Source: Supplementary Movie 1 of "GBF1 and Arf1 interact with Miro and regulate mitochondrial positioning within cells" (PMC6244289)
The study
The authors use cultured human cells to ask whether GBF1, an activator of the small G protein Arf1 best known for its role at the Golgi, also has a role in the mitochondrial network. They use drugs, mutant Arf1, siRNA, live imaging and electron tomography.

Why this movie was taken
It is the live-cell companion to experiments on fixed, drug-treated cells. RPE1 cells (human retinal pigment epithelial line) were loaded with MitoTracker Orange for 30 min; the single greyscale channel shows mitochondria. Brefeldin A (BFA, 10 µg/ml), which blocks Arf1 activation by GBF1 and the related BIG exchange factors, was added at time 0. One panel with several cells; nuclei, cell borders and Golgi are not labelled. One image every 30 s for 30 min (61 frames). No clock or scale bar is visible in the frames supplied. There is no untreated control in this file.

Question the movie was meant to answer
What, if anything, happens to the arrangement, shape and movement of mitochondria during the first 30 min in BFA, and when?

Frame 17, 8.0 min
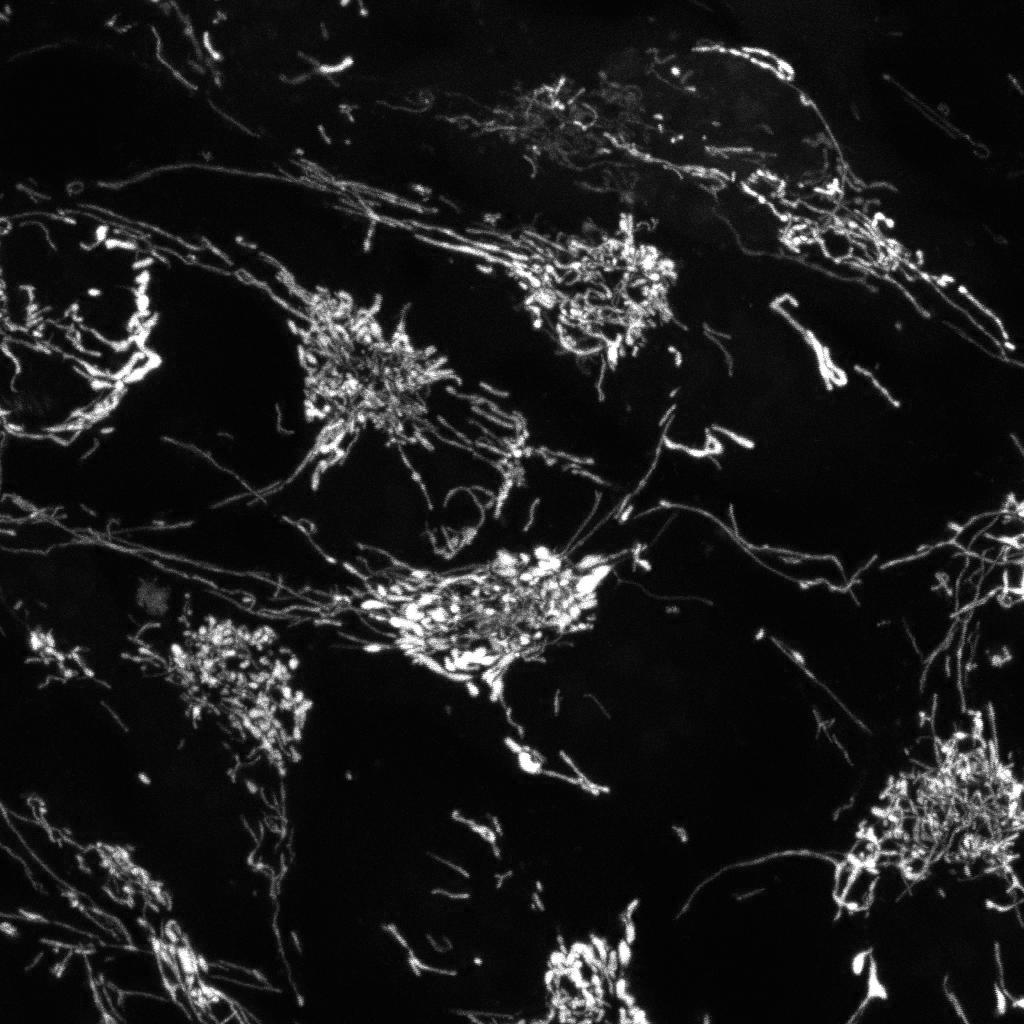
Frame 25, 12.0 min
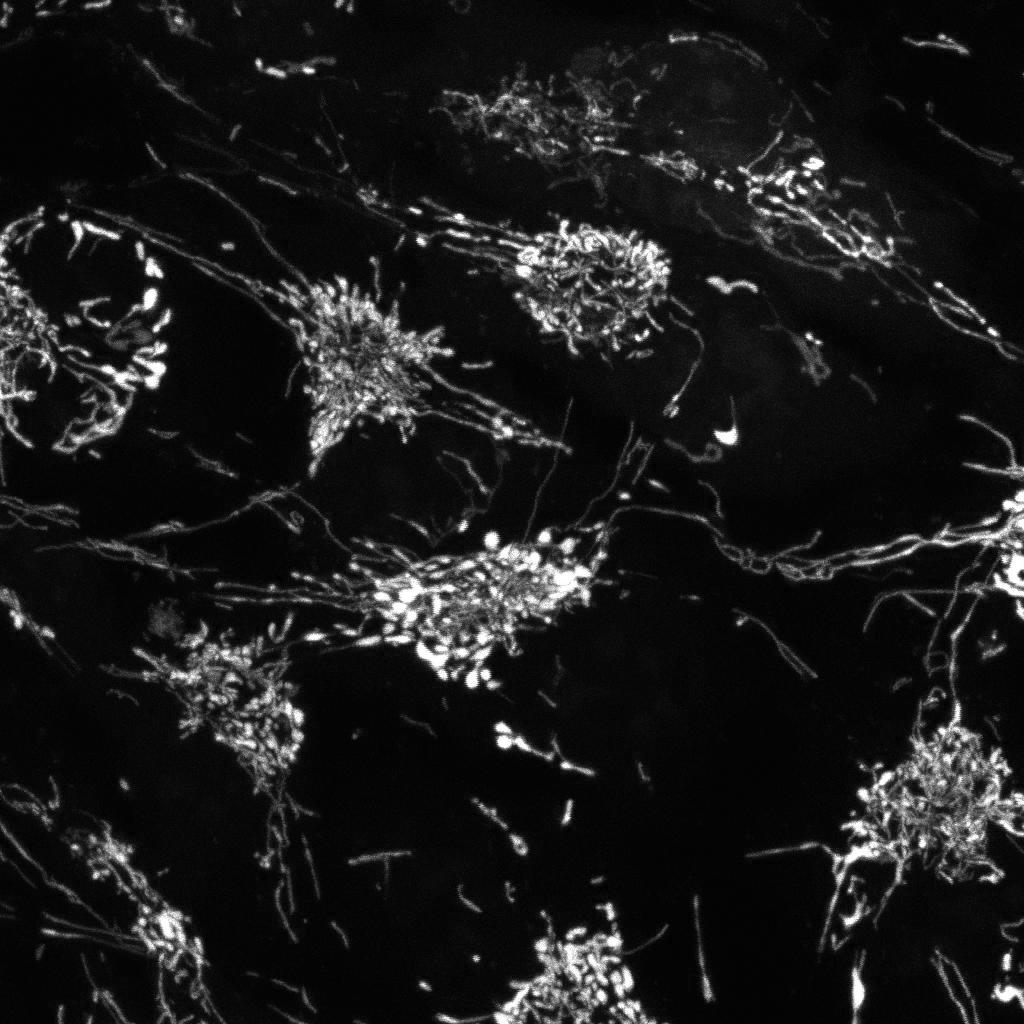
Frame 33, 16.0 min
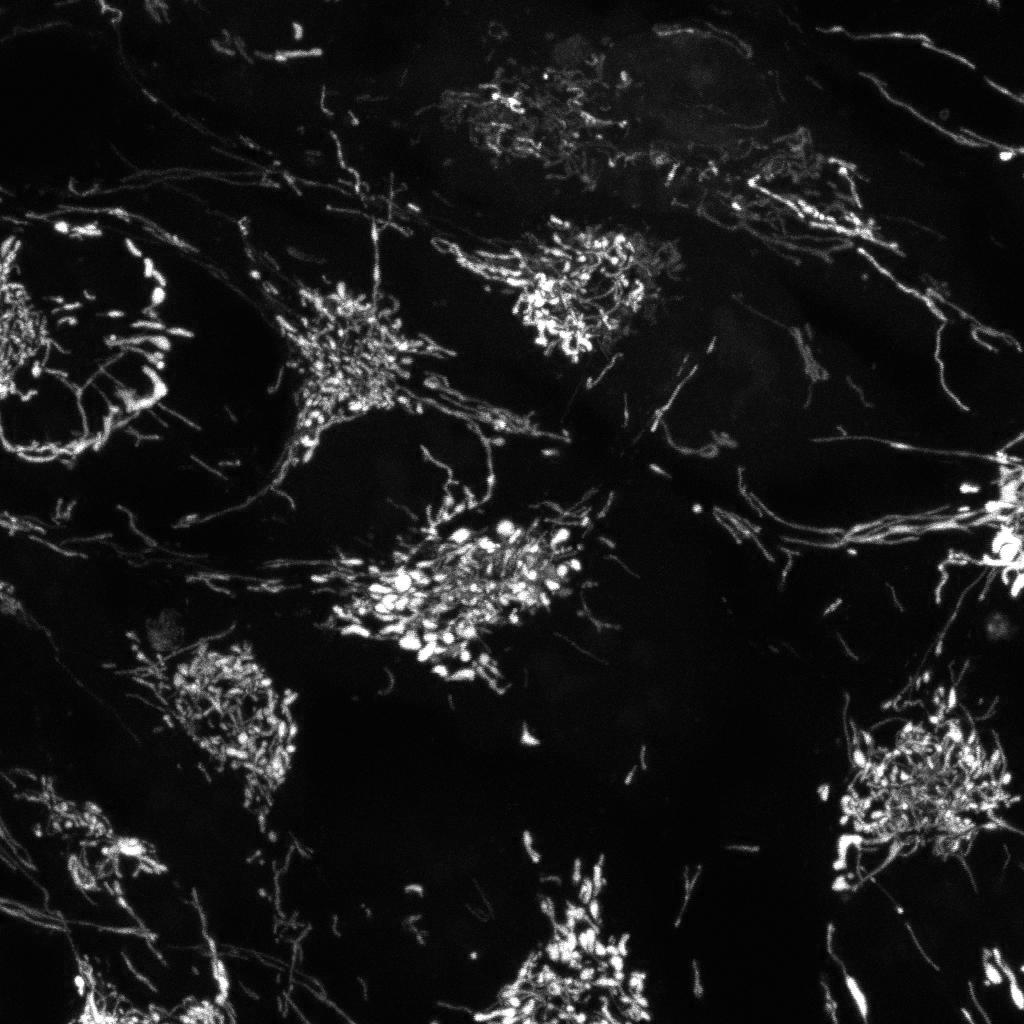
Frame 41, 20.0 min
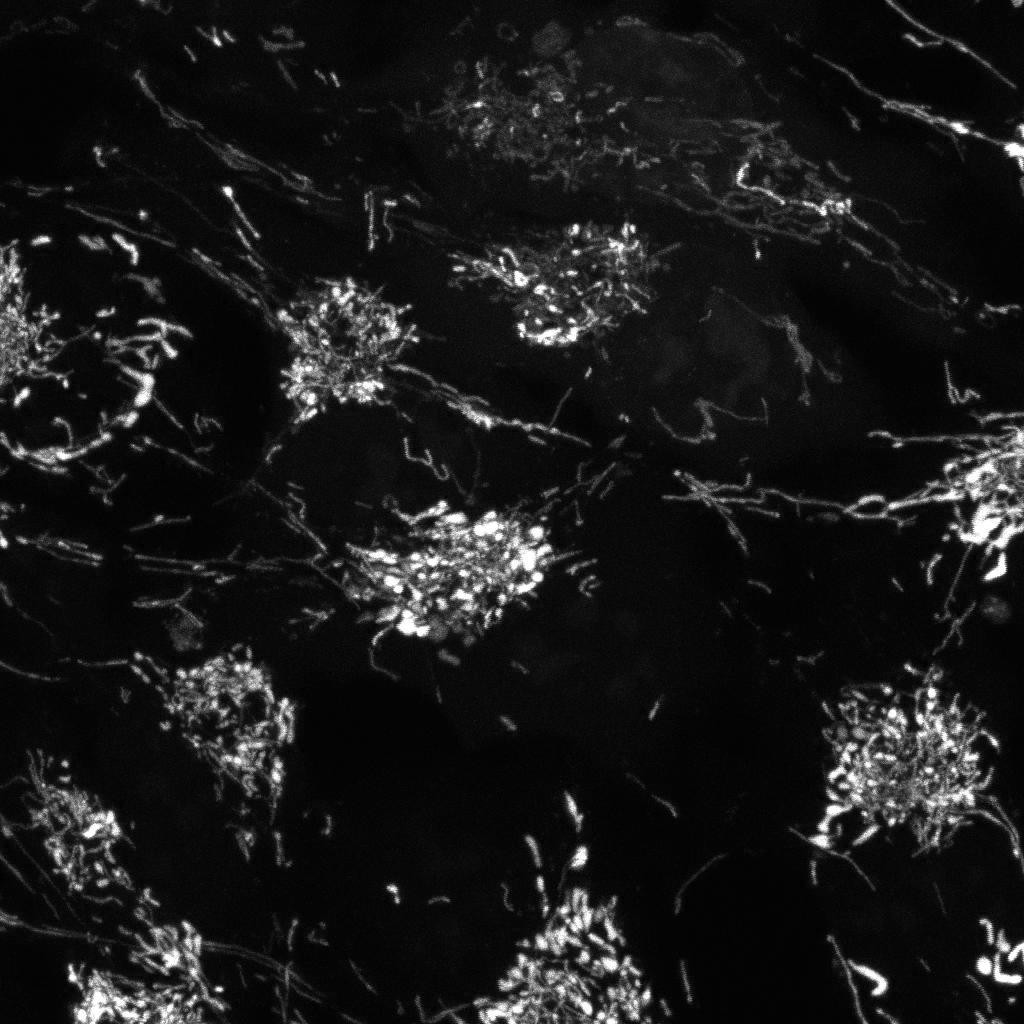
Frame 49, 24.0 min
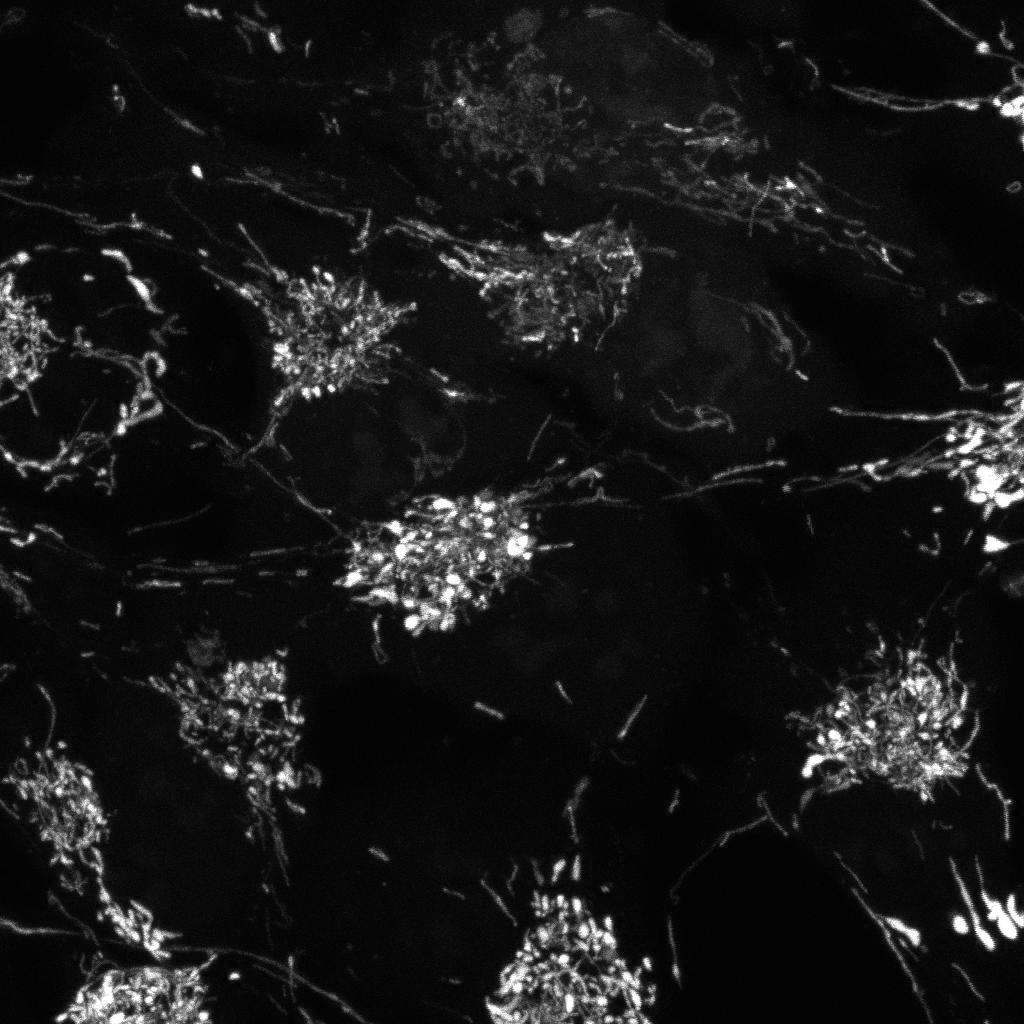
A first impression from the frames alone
One connected mitochondrial unit loses and regains MitoTracker repeatedly while keeping its shape. Frames: the same strand is faint at 6-6.5 min, visible at 7.5-11, pale at 12, bright at 13-17, nearly gone at 18-20, bright at 20.5-21 and faint again by 22-24 min, with its branches in much the same place, while the adjacent mass and a detached piece beside it stay bright. Inference: a relaxation-type cycle of membrane potential confined to one electrically continuous unit. The drops are minutes apart and the last recovery is short, so the unit may be becoming less able to recover. A detached piece that escapes the drop would mark the electrical boundary, making the flicker a readout of which tubules share a matrix or inner membrane.

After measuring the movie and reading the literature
Linked mitochondria lose and regain dye in blocks
In one living cell, a branched stretch of mitochondria lost most of its dye four times, each within 30 to 60 seconds, and regained it three times while neighbours stayed bright; this resembles the known flickering of mitochondrial voltage across linked tubules, but voltage was not measured separately and neither the drug nor the imaging light has been shown to be the cause.

What cannot be tested comes first. No second marker was imaged, so voltage is inferred from dye. The DMSO and GCA movies were thresholded, which deletes dim tubules, so they cannot serve as controls. Light dose was not varied.

What is seen is clear. MitoTracker Orange enters mitochondria because of their inner-membrane voltage. One branched strand beside a nucleus dropped four times, at 5.5, 11.5-12, 18 and 21.5-22 min, and recovered three times. In the first drop its right arc went from 202 to 44 above background between two frames and was back to 183 by 8 min. After the fourth it stayed dim in the traced frames, and dim remnants are visible to the end of the frames inspected.

This is not focus or bleaching. Tubule profiles did not broaden in four of four drops, and integrated signal fell about six-fold or more where measured. Bright neighbours were flat at drops 1-3. They fell 13% at drop 4, which is against perfect independence but small beside the strand's 85%.

Two parts of the reader's account need narrowing. The dimming group is not fixed: in three of four drops a part stays bright for at least a frame, and the strand remodels. It is also not unique: the upper-right cell shows three drops and three recoveries, though measured in a fixed box through which tubules move.

The best reading is reversible voltage loss shared by electrically linked tubules. The bright intervals last about 4, 5 and 1 min, so no cycle is established, and 'less able to recover' rests on one drop. Light is a plausible helper: a related MitoTracker is a photosensitiser, and lit TMRM flickers in connected domains. Nothing here ties the events to BFA.

The source paper uses the movie for condensation only; the passages, Figs 1, 2 and 8 and the supplement text do not treat potential. The nearest known result is PMC4244163. PMC3981180 adds that drops spread further than matrix protein, so flicker borders are not a simple map of a shared matrix.

A tempting extra, that a still-charged bead restarted the dark arc at 20.5 min, was tested. The bead lost its dye a frame earlier and the arc gained only about a quarter of it, while total signal then rose by 24,500 units, far more than the left strand gave up. Uptake, or dye from the adjoining bundle, is needed; handover is not shown. This is a good example of a known behaviour, useful mainly as a warning when MitoTracker brightness is read in live movies.

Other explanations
1. Focus/z-drift (3%): predicts broadening; absent in 4 of 4 drops, and crossing structures stay sharp.
2. Photobleaching alone (under 2%): 3 of 4 drops recover; whole field only declines smoothly.
3. Display or frame artefact (under 1%): references flat at drops 1-3 and down only 13% at drop 4.
4. A different mitochondrion replacing the strand (10% for any one recovery, about 2% for all): branches are recognisable across each drop, but f16-19 and f26-27 remodel.
5. Permeability-pore opening (about 40% as the mechanism inside the best explanation; untested): beaded or loose look at f15 and f46-50 is compatible; the measured profiles do not broaden, which speaks against marked swelling of those thin sections.
6. Dye redistribution or quenching change without potential change (8%).
7. BFA/GBF1 effect on potential (10% as main cause): no untreated raw movie, so neither shown nor excluded.

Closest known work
Nearest: PMC4244163 (opened, passages): light-induced TMRM flicker in myotubes, with repeated de- and repolarisation in 'flickering domains' read as electrically connected subnetworks. Same: repeated, local, reversible, cationic dye plus light. Differs: muscle cells, 2 s frames, TMRM, no BFA.
PMC3981180 (opened, passages): potential drops spread along contiguous mitochondria, wider than matrix photoactivated-GFP areas, correlate with fusion and equalise neighbours; its introduction credits Duchen 1998, Huser & Blatter 1999 and De Giorgi 2000 with propagation along interconnected mitochondria (not opened). It weakens the claim that flicker borders map matrix continuity.
PMC5331265 (opened, passages): potential drops about 1 per cell per min in MEFs, without needing OPA1.
PMC6009383 (opened, abstract): MitoTracker Red CMXRos as photosensitiser causing potential loss; no flicker.
PMC8278022 (not opened): spontaneous transient depolarisation from plants to mammals.
Left as new: only the setting (RPE1, MitoTracker Orange, BFA present) and minutes-long lows.

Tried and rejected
Fixed-box 'mass' and 'upper bundle' references were rejected because cells move through the boxes; the bundle box fell 90 -> 38 at f25-26 as the strand recovered. Percentiles outside the strand were used instead. The automated survey (209 drop, 154 rise candidates) only chose places to look; moving tubules give false hits, so no rate is reported. FWHM at f12 and f14 first failed for too few profiles and was measured on re-seeded lines. The second-cell 'isolated piece' box was discarded because different structures pass through it. Searches for recovery by fusion with a charged piece and for BFA/GBF1 and potential found no direct match. The bead-handover idea was tested by a dye budget and weakened.

